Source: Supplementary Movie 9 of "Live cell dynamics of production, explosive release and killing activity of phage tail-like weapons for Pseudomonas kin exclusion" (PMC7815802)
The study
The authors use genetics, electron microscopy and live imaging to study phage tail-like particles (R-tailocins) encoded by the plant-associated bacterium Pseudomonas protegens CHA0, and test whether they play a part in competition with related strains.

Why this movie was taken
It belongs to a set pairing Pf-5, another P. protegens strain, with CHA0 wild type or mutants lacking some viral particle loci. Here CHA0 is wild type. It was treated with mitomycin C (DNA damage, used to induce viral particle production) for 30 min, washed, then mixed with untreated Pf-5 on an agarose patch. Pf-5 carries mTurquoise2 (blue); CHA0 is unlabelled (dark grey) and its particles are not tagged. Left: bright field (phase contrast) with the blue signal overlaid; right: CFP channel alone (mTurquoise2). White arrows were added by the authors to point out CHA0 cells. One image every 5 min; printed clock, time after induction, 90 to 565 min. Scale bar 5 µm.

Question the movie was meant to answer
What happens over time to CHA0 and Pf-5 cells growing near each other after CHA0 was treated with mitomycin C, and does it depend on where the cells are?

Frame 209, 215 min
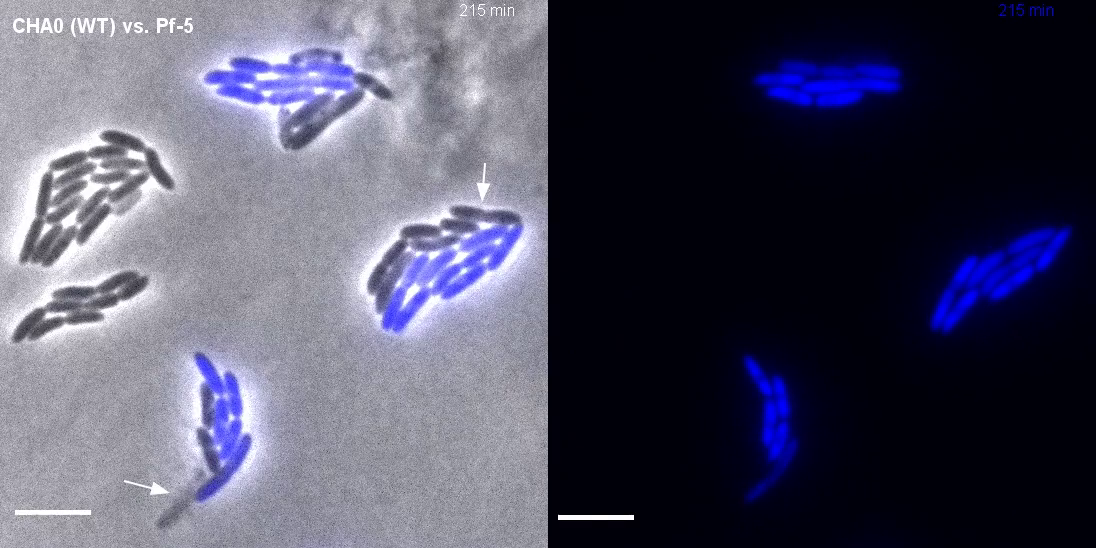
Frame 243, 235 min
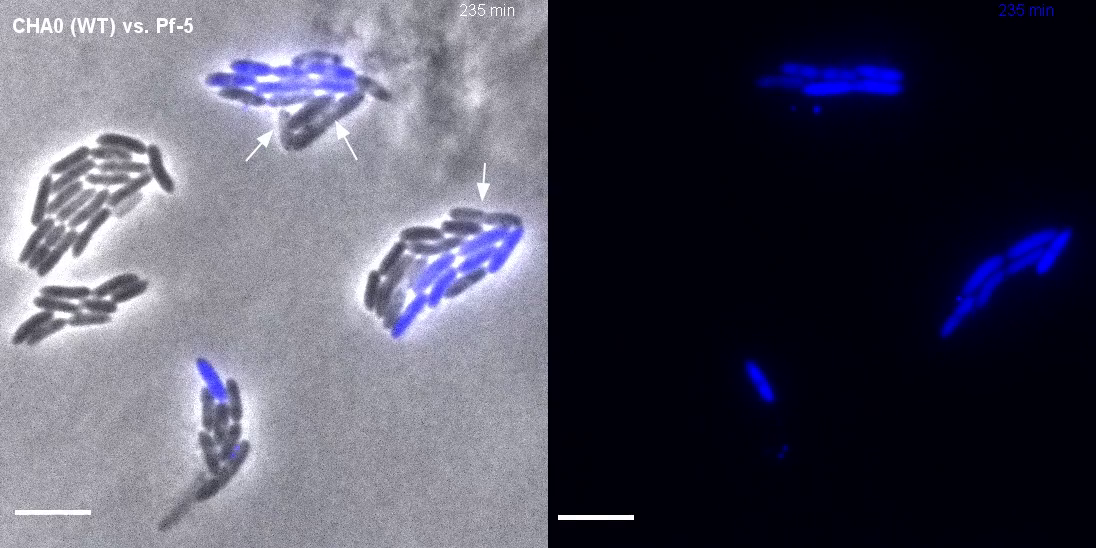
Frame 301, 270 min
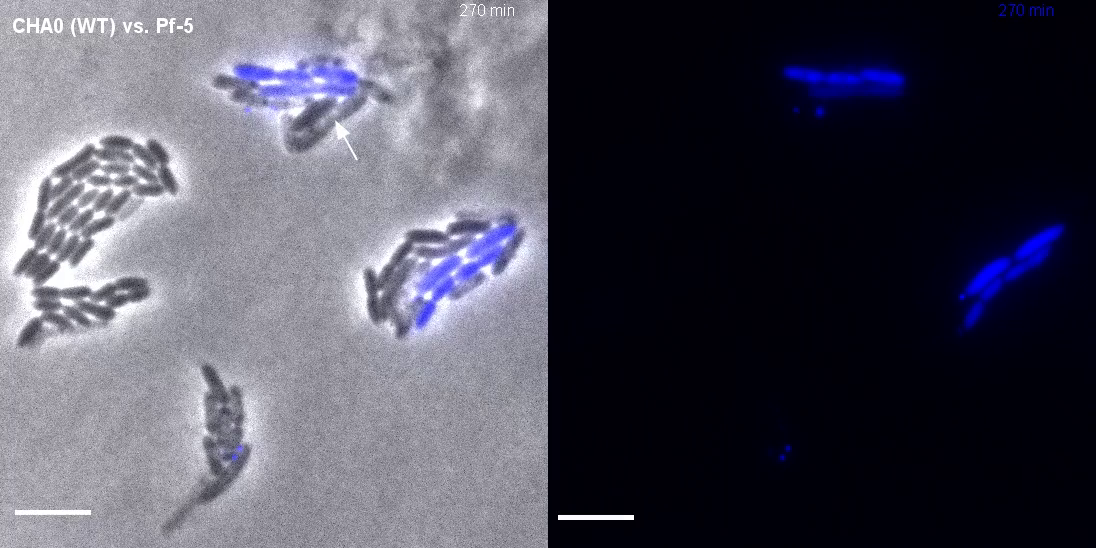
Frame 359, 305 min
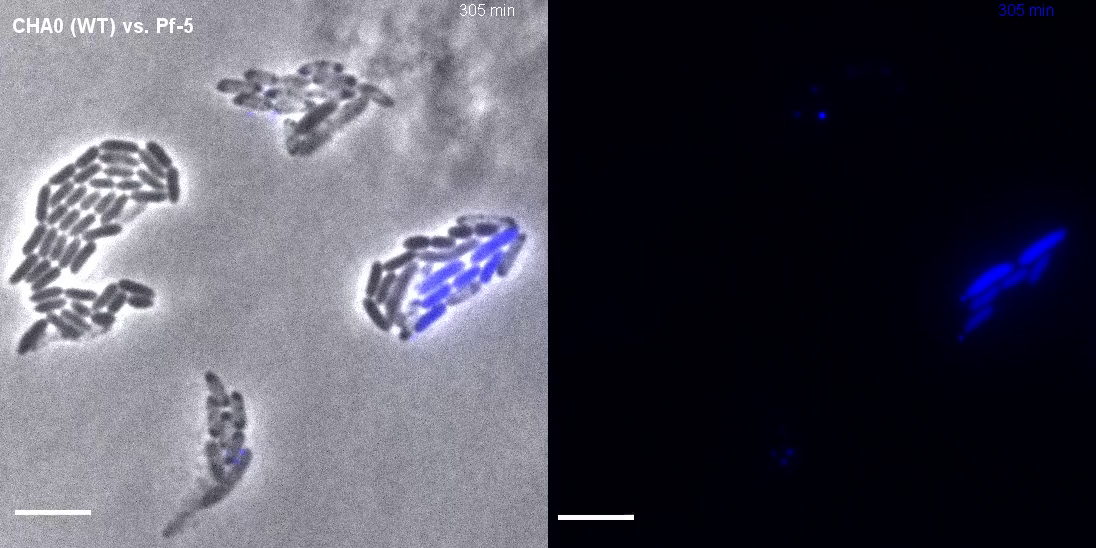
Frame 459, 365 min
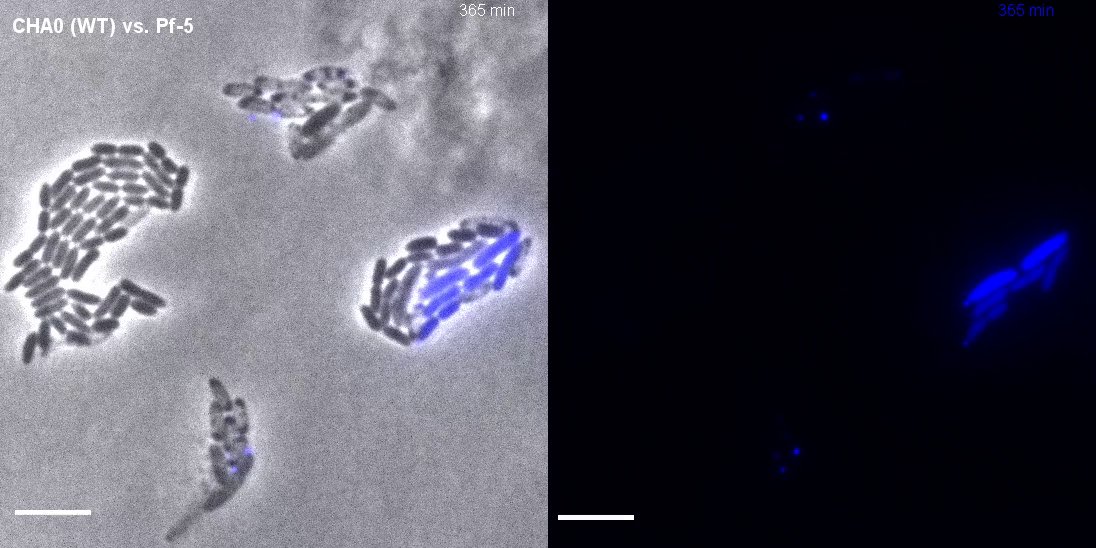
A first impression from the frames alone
Pf-5 nearest the fading CHA0 cell survives while Pf-5 farther away dies, the reverse of the lowest group. Seen: the arrowed CHA0 cell loses density from about 225 min and is little more than an outline by 270. The Pf-5 cells next to it keep mTurquoise2 to 565 min, and the ones that empty from 230 min lie toward the other end or on the outer side. In the lowest group, death runs outward from an abrupt burst. Inference: a CHA0 cell that fades may release few active particles, either because it died of mitomycin damage or because its particles stayed in the shell. The fatal dose in this group then came from elsewhere. Alternatively these Pf-5 cells are less susceptible. Death mode may predict killing better than distance does.

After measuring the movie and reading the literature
A fading attacker may keep its weapons inside
In one mixed cluster some target bacteria live on beside a slowly fading attacker while others farther away die, but the first deaths come too early to blame on it; in another movie one fading attacker kept its labelled particles inside its shell, so a link between how an attacker dies and how many it kills is possible but untested.

The tests that would settle this, tagged release from the fading cell itself and killing scored by death mode over many cells, cannot be run here: Movie 9's particles are untagged and it holds one clear case. The distance test was run and was not significant.

CHA0 kills its relative Pf-5 by dying: a producer lyses and scatters phage-tail-like needles. The first reader saw a CHA0 cell fade instead of burst, with living Pf-5 beside it and dead Pf-5 farther off.

The fade is real. An arrowed CHA0 pair loses phase density smoothly from 225 min, to half by about 250-260, while a neighbouring CHA0 row stays dark. In the lowest group a CHA0 swells at 180 and is gone at 185.

The geometry is only partly as described. Five of nine Pf-5 in the right group die. Of the two closely bordering the fading pair, one lives and one dies. Dead cells are on average farther away (5.9 v 3.7 µm, p = 0.11).

Timing matters most. After a visible lysis, Pf-5 loses signal 20-45 min later. Here two Pf-5 are dark 5-10 min after the fade starts, and in the top group one is dark before its CHA0 neighbours visibly fade. The first deaths probably came from particles already spread, perhaps from the lowest group 16-25 µm away; that source is inferred. Two later deaths could still be the fading pair's work.

Could a fading cell keep its needles? In Movie 5 one tagged CHA0 goes pale in place and holds a row of foci in its outline to at least 350 min, with no drop in signal, while a region of bursting cells loses half within 10 min; the Pf-5 touching the shell lives. That is one cell. Another pale cell nearby shows no clear foci, the tag weakens the weapon, and Pf-5 also survive beside obvious bursts. So retention is seen once; sparing because of retention is untested. The control lacking tailocin #1 shows no visible killing. A jump at 270-275 min makes death times there unsafe.

The spatial puzzle is known: Reviewer 2 asked why near Pf-5 live while those behind die, and the authors cited uneven ejection and insufficient dose. Supplementary Fig. 4a shows what looks like another field, with many dead Pf-5 beside CHA0 ghosts. Fig. 4 shows only spheroplast and burst. Nearest related work describes explosive and other deaths of pyocin producers.

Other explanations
1. Fading CHA0 release few active particles (first reader). About 30%, compatible with the above.
For: in Movie 5, one tagged CHA0 is dark at 130-140, pale by 180-200 without rounding, and keeps a row of tailocin #1 foci within its outline to at least 350 min; magenta in a tight box goes 19,237 (220 min) to 19,196 (230) to 25,466 (290) with no drop, while a box over bursting cells falls from 175,556 (210, partly saturated) to 89,350 (220); the touching Pf-5 lives to 350. In Movie 9, F survives in contact, and a second CHA0 fades at 425-440 with no nearby death seen to 565.
Against: E dies; a second pale cell in the Movie 5 view shows no clear foci, so it may simply have made none; box values include neighbour glow, and foci could be aggregated fusion protein; the tag weakens tailocin #1; Pf-5 also survive beside obvious bursts in Movies 4 and 5; in Supplementary Fig. 4a many Pf-5 beside CHA0 ghosts inside the cluster are dead.
2. Survivors are tolerant or slow-growing. They outlived both fades, but they sit together, which suits position as well. About 10%.
3. Display artefact. Blue and density are lost cell by cell while neighbours stay bright; under 5%. Only times at and after the 270-275 jump are affected.

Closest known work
Nearest: PMC7815802 (source paper, opened, with review file): same strains and the same near-alive/far-dead pattern, in non-induced movies. Left as new: a producer that fades in place and keeps tagged foci (1 cell), and the untested link to sparing.
PMC8609362 (opened, passages): P. aeruginosa pyocin producers lyse explosively, sometimes through spheroplasts; some cells lyse without strong reporter; removing holin/lysin or the cluster blocks explosive lysis but only delays death. Two death modes; no per-event neighbour killing in the passages read.
PMC8092213 (opened, passages): sensitive P. syringae survive tailocin as persisters; no spatial test in the passages read.
Abstract only: PMC4834629 (endolysin needed for explosive lysis), PMC4353708 (lysis gene sets amount of colicin released).

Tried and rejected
Distance to the lowest-group bursts, either fading half and the top CHA0 as predictors of death: none significant, 9 cells. Depth: suggestive, A is an exception. First fade measure was contaminated by neighbours and replaced. Fixed-box CFP after about 250 min is contaminated for D and E; death calls rest on images too. The fixed-point trace for the 425-440 fade was uninformative; judged by eye. In a check the larger box round the fading Movie 5 cell fell from 48,491 to 36,457 at 220-230 because it included a neighbouring bright cell; the tight box did not fall. Its phase trace uses a fixed line that the cell drifts from, so the fade there rests on images. The a check phase panels were blank. Movies 7 and 12 not opened.

